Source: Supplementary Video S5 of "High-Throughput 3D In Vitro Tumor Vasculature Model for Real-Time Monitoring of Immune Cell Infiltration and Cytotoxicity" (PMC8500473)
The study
The authors grow human endothelial cells (HUVECs), lung fibroblasts and colorectal cancer cells together in fibrin gel in a microfluidic chip. Over 5 days this gives perfusable vessels with cancer cell clusters around them. They then add human primary natural killer (NK) cells and compare several cancer lines.

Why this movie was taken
It shows the whole field for one line, LoVo (subtype CMS1). NK cells, expanded from donor blood, were introduced into the vessels by gravity-driven flow; the dose in this movie is not stated (0.05 or 0.1 million per ml were used). Red: lectin, endothelial cells. Green: EpCAM, cancer cells. The lectin also stains LoVo cells, so co-stained parts look yellow. White: NK cells (CellTrace Far Red). Blue: dead cells. Fibroblasts have no marker described. Single panel; printed clock read as h:min, 00:00 to 22:40, about 5 min per frame. Scale bar 200 µm.

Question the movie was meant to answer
Where do the NK cells go over about a day, and does cell death change in the cancer clusters or the vessels?

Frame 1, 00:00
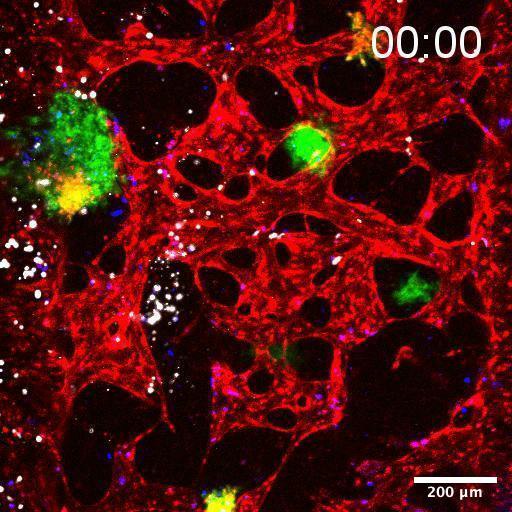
This is a self-assembled tumour vasculature. HUVECs have joined into a lectin-labelled network around avascular islands of fibrin gel, where the unmarked fibroblasts presumably support the vessels. LoVo cells form EpCAM-positive clusters in or beside these islands: a large, loose one at the left, a compact one pressed against vessel walls near the centre, and several smaller ones. Some clusters also bind lectin, so lectin there need not mean endothelium.

NK cells delivered through the lumen must adhere, cross the endothelium and crawl through fibrin before they can touch a tumour cell and release perforin and granzymes. LoVo is known from other work to lack surface HLA class I through B2M loss, which should remove an inhibitory signal to NK cells. The movie tests whether they arrive and kill, and whether vessels are harmed too.

At the start, NK cells are mostly round and concentrated on the left, probably reflecting delivery by flow. A dense group occupies a lectin-poor gap; whether it lies in gel or in a poorly labelled lumen is unclear from one projected view. Few touch the clusters. Dead-cell signal is already scattered along vessels and in the large cluster, so there is a baseline of death that cannot be attributed to NK killing.

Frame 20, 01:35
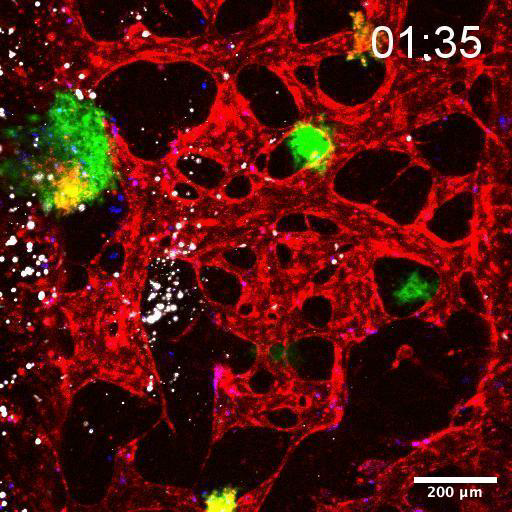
The NK cells are in an early search phase: they move, but most have not yet left the places where they first lodged. The group below the large LoVo cluster spreads from a clump into a loose ring within about 15 minutes, then keeps reshuffling. That suggests active crawling, although residual flow could contribute. Elongated NK cells seen along the central vessel at the start are gone from those positions, as expected if they crawled or were carried along the lumen. The dense group in the lectin-poor gap rearranges but stays put, so it is probably confined or slowed there.

A few NK cells lie over the lower-left part of the large cluster and change position, but projection cannot prove contact. The LoVo clusters keep their shape and EpCAM signal, with no clear rise in death inside them. Dead-cell signal becomes more concentrated at one blunt endothelial end in the lower centre, without NK cells crowded there, so local stress or retraction is as plausible as killing. The rest of the network holds.

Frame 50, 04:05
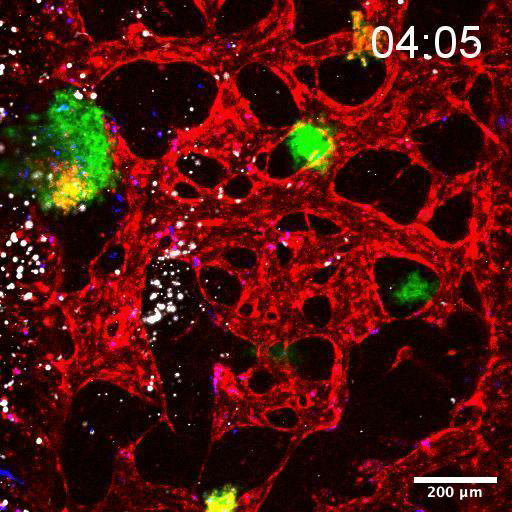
The NK cells now show two behaviours: a mobile minority passes through vessels, while most stay round and lodged. Elongated NK cells lie over the vessel between the two NK-rich patches at about 02:00 and are gone from there by 02:25, fitting crawling or carriage by flow. The group in the lectin-poor gap keeps almost the same arrangement for 2.5 hours, so I would now call these cells trapped or non-motile rather than slowly crawling. Whether they are alive cannot be read here, because their bright label would hide dead-cell signal.

Dead-cell signal appears by about 02:00 and persists in the vessel wall beside that gap. Endothelial injury by NK cells is possible, but other dying cells there would look similar. In the large LoVo cluster the same few NK cells remain: two or three pale ones over the lower-left part and a round one at the lower edge that has hardly moved since the start. A dead spot near the top, faint from the beginning, is brighter, but total dead-cell signal in the cluster is flat, so presence alone has not brought killing.

Right of centre, a thin endothelial bridge shortens to a stump, joining two gel islands, probably ordinary pruning since no NK cells crowd there.

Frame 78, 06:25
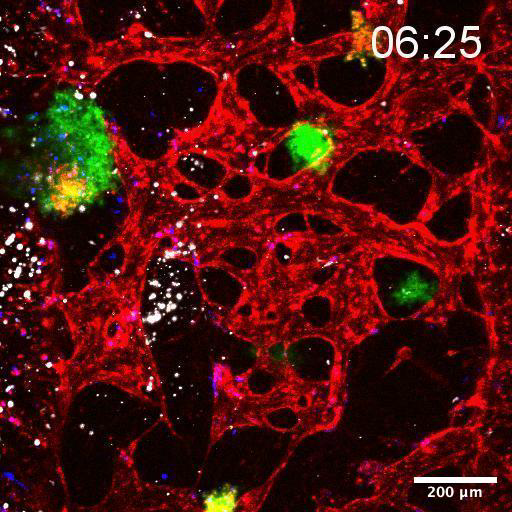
The first change that fits NK killing appears in the large LoVo cluster: from about 06:00, more small dead-cell spots show up in its upper and left parts. NK cells have lain over its lower-left part since the start, so perforin and granzyme delivery is plausible, but few spots sit directly beside a visible NK cell. Spontaneous LoVo death would look the same. The cluster keeps its outline and most of its EpCAM, so any killing is cell by cell.

NK cells also reach farther. One elongated NK cell crawls over and around the small cluster in the right-hand gel island from about 04:35 and is still there at 06:25. After nearly two hours of repeated apparent contact no death is visible, so touching a LoVo cell does not by itself bring a quick kill. Another NK cell slips from the vessel edge into a tiny central island by about 05:55 and moves within it, suggesting it has left a vessel, although projection cannot prove this. The group in the lectin-poor gap still holds its arrangement.

The vessel network stays largely intact, and its scattered dead-cell signal shows no broad rise that would indicate general endothelial killing.

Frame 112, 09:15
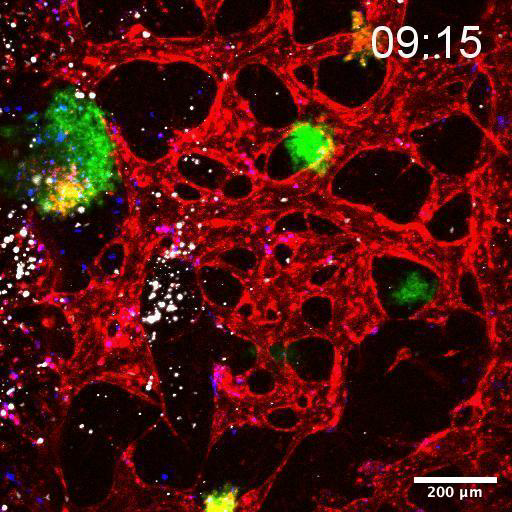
Death keeps rising in the large LoVo cluster, and mobile NK cells now reach the gel beside it. The pale, round NK cells over its lower-left part are the same small set that has been there since early on, so no clear recruitment onto the cluster is visible yet. Single NK cells, some elongated, appear in the gel just below it from about 07:45, at changing positions, so some are probably crawling through fibrin. Dead-cell spots grow in number or brightness in the cluster's upper-left part, where few NK cells are visible, which weakens a simple link to contact; unseen NK cells at other depths or spontaneous death could explain it. More spots also appear in the gel beneath, possibly fibroblasts or other cells. The cluster keeps its outline, and the compact central and right-hand clusters show no clear new death. The NK cell on the right-hand cluster leaves it for the vessel edge by about 06:55, having killed nothing visibly.

The NK cell in the tiny central island also moves out of it by 06:55, so its stay there was brief. The group in the lectin-poor gap stays put.

The endothelium still remodels: a lectin-lined island edge sharpens at lower left, without widespread vessel death.

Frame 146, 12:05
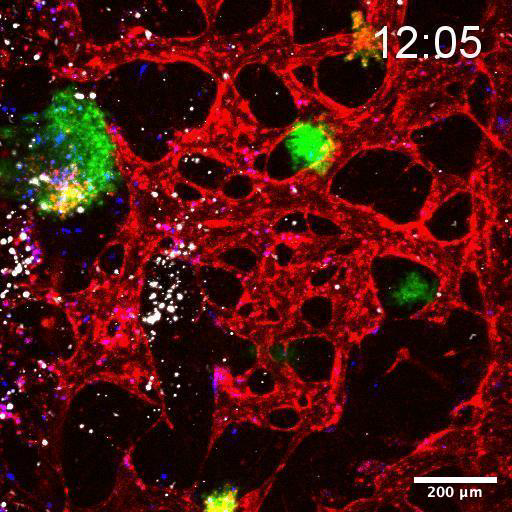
NK cells keep engaging the large LoVo cluster. From about 10:15 the pale NK cells over its lower-left part become brighter and irregular and draw together, fitting active movement over or into the tumour edge, though a shift in depth would look similar. Dead-cell signal there climbs steadily, its area about 40% larger at 12:05 than at 09:15, while EpCAM and outline hold. From about 10:45 some pale patches over the part that binds both EpCAM and lectin may be dying LoVo cells rather than NK cells, because dead-cell signal added to those two labels looks like NK signal. The compact central cluster gains its first clear dead spot at about 10:05; the right-hand one shows none.

NK cells at the left edge reshuffle, whereas those in the lectin-poor gap still barely move. A few elongated NK cells now lie within right-hand gel islands, consistent with extravasation.

In the upper gel island a thin dead-cell streak appears beside the vessel wall at about 11:45 and lengthens by 12:05. Its shape suggests a dying fibroblast; one small NK-like spot lies at its vessel end.

At lower left, a thin endothelial strand shortens to a stump. No NK cells crowd it, so pruning remains likelier than killing.

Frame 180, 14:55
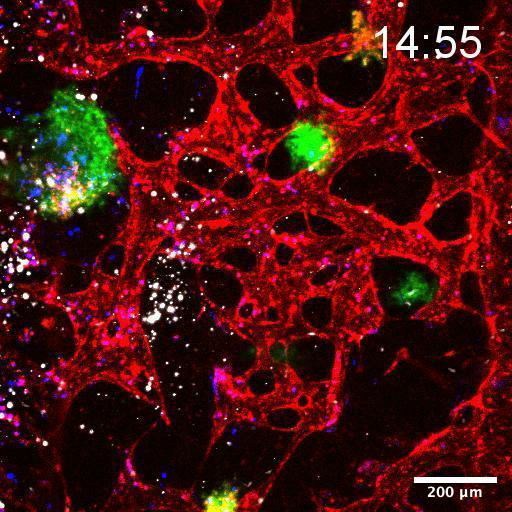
NK cells now engage the right-hand LoVo cluster in earnest. One enters from the vessel edge by about 12:35, two crawl over it by 13:05, and two bright NK cells meet at its lower margin at about 14:25–14:35 before spreading over it. At 14:55 a faint dead-cell signal is just starting where they met. Earlier visits here brought no death, so contact and killing are separable steps.

In the large cluster, dead-cell signal keeps growing over the lower-left part and the adjoining left edge. A few rounded NK cells lie there, but much of the pale mottling over the EpCAM and lectin co-stained area is static and is probably dead-cell signal on co-stained LoVo cells, so NK numbers cannot be counted. Contact-dependent killing fits but is not shown. Most of the EpCAM mass persists. The compact central cluster remains largely unaffected.

Death now rises over the vessels too: from about 13:00, dead-cell spots over the network away from the clusters increase, to roughly 100 at 14:55 from about 65 at 12:05. Most are probably endothelial, and the network remains continuous. Below the large cluster, endothelial strands sharpen around a small gel space, probably through continued remodelling. The NK group in the lectin-poor gap remains essentially immobile.

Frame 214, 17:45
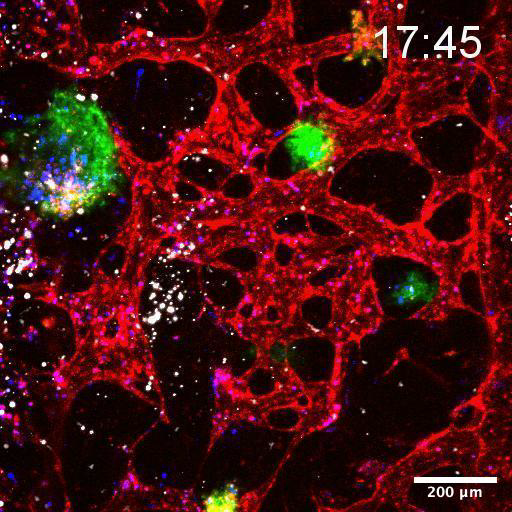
The right-hand LoVo cluster now dies where NK cells touch it. A dead spot is clear by 15:05–15:15 at the margin where two NK cells met at about 14:25, more appear by 15:45, and several are present at 16:50–17:45 with elongated NK cells still moving among them. This is the best sequence yet for contact-dependent killing: death follows that close engagement within about 30–50 minutes, although NK cells had been crawling over the cluster since about 12:35. The delay may reflect search or a need for repeated contacts.

In the large cluster, dead-cell signal becomes denser and more granular around the lower-left part, while the EpCAM-rich upper right stays largely intact. The compact central cluster gains a second faint spot or two, although NK cells pass in the vessel beside it.

Small elongated NK cells change position in several gel islands, fitting continued crawling through fibrin, whereas the group in the lectin-poor gap remains fixed. Death over the vessels keeps rising alongside, with roughly 130 spots away from the clusters at 17:45 against 100 at 14:55. The network remains continuous, so endothelial cells are probably being lost one by one without collapse. HUVECs are known targets of activated NK cells (PMC3002963), but culture death could contribute.

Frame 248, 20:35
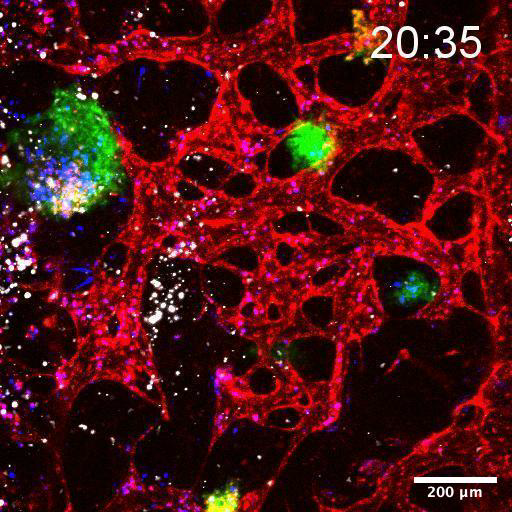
Death now spreads through both NK-visited LoVo clusters. In the right-hand one, the few dead-cell spots of 17:45 become many by about 19:10 and then level off as the NK cells move to its edge, where at least one remains at 20:35. In the large cluster, dead-cell signal fills in around the lower left, and some spots now dot the EpCAM-rich upper right. That fits serial killing advancing inward, though released dye-binding debris could contribute. The compact central cluster keeps its bright core. Elongated NK cells pass through the gel beneath the large cluster around 19:10–19:40.

In a small gel space farther below, two long, thin dead-cell streaks appear; their spindle shape suggests dying fibroblasts. NK cells are directly involved in time and place: one settles in this space from about 18:25, the upper streak starts at about 18:45 after NK cells have crossed there, and the lower one starts at about 19:20 exactly where an NK cell lies. Both lengthen through 19:55. NK killing of stromal cells is therefore likely, though one projected view cannot prove contact.

Dead-cell spots over the vessels rise a little further, yet the network stays continuous. The NK group in the lectin-poor gap remains fixed.

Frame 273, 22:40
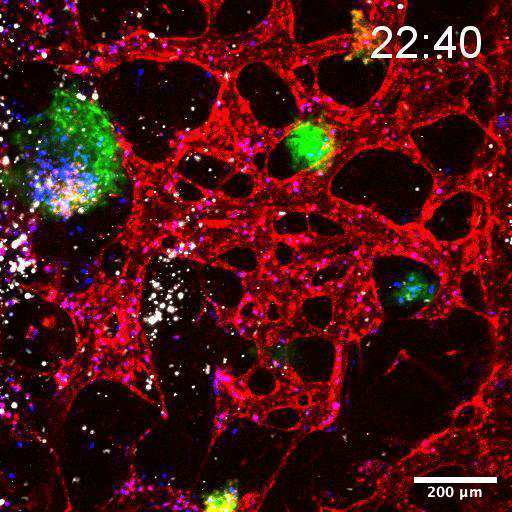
NK attack on the LoVo clusters continues at a slower pace. In the right-hand cluster an NK cell is back over the EpCAM area by 20:55 and elongated NK cells keep crossing it to 22:40. One more dead cell emerges from about 21:05 at the margin facing the vessel, where NK cells had lingered, and is distinct by 21:55, so killing there has not stopped. The large cluster's dead-cell signal levels off from about 21:30, dense around its lower left, with scattered spots in the surviving EpCAM-rich part. The compact central cluster stays bright with only a few dead spots, consistent with limited access, though resistance is not excluded.

The long dead-cell streaks in the small gel space shrink into short spots between about 21:15 and 22:40, and the older streak in the upper gel island fades to a spot at its vessel end. That fits dead fibroblasts retracting and condensing.

Small elongated NK cells keep changing position in gel islands, while the group in the lectin-poor gap stays fixed. Dead-cell spots over the vessels also level off, at more than three times their number at about 04:00. After nearly a day, LoVo death is patchy and, in the right-hand cluster, follows NK contact, while the vessels remain continuous despite substantial death over them.

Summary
HUVECs form a lectin-labelled network around gel islands that hold LoVo clusters, so NK cells delivered through the lumen must leave the vessels and crawl through fibrin to reach most targets. At 00:00 NK cells lie mainly on the left, and a few already lie over the lower left of the large LoVo cluster. Over the first hours some move through vessels while many stay lodged. Dead-cell spots rise in the large cluster from about 06:00 and become dense over its lower left by 17:45. One NK cell crawls over the right-hand cluster from 04:35 to 06:55 without visible effect. Others arrive from 12:35; two meet at its margin at about 14:25, dead-cell signal starts there at 14:55–15:15, and many spots are present by 19:10. Delivery of perforin and granzymes on contact is the likely mechanism, but it is not visible here. The compact central cluster keeps its bright EpCAM core and gains only a few dead spots. Endothelial strands prune and islands change shape, yet the network stays continuous. Dead-cell spots over the vessels fall at first, then rise from about 12:00, from roughly 45 at 04:05 to about 145 at 20:35–22:40.

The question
The movie answers it partly. NK cells stay concentrated on the left and in one lectin-poor gap, while a minority reaches gel islands and LoVo clusters. Death rises in both NK-visited clusters. In the right-hand one, death follows close NK engagement by about 30–50 minutes and most new dead spots had an NK cell within about 10 µm in the preceding half hour, so NK killing is likely. In the large cluster it is less certain, because dead-cell signal on cells carrying both EpCAM and lectin looks like NK signal. Vessels are not spared: death over them more than triples without collapse. Only about one in five of these new spots had a moving NK cell that close beforehand, little above chance, so their cause is open. The authors' whole-field HT29 and SW48 movies, also with NK cells, show no such late vascular rise, although display settings and possibly doses differ. HUVECs can be killed by activated NK cells (PMC3002963), but projection cannot confirm contact or extravasation, and no NK-free control is shown to separate killing from culture death.

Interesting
First, death in the large cluster concentrates around its lectin-binding part, while its EpCAM-bright upper right and the compact central cluster are less affected. Lectin-binding LoVo cells may be more accessible or more recognisable, or simply nearer the NK cells already there. Confidence is low, because the lectin-positive cluster at the lower edge shows only a few dead-cell spots. Sorting LoVo by lectin binding and comparing NK killing in mixed gels would test this.

Second, the NK group in the lectin-poor gap holds almost the same arrangement from about 02:00 to 22:40, while the group at the left edge keeps rearranging. The immobility is clear; its cause is not. These cells may be trapped, inactive or dead, and their bright label would hide dead-cell signal. Three-dimensional imaging with separate channels and perfused dextran would tell.

Third, long, thin dead-cell streaks appear in a small gel space from about 18:45 and 19:20 and shrink to spots by 22:40, probably dying fibroblasts (moderate confidence). NK cells lie in that space beforehand and touch the second streak as it starts, and a small NK-like spot lies at the origin of a similar streak in the upper island at 11:45. NK cells may therefore kill stroma as well as tumour. Labelled fibroblasts, with and without NK cells, would test this.

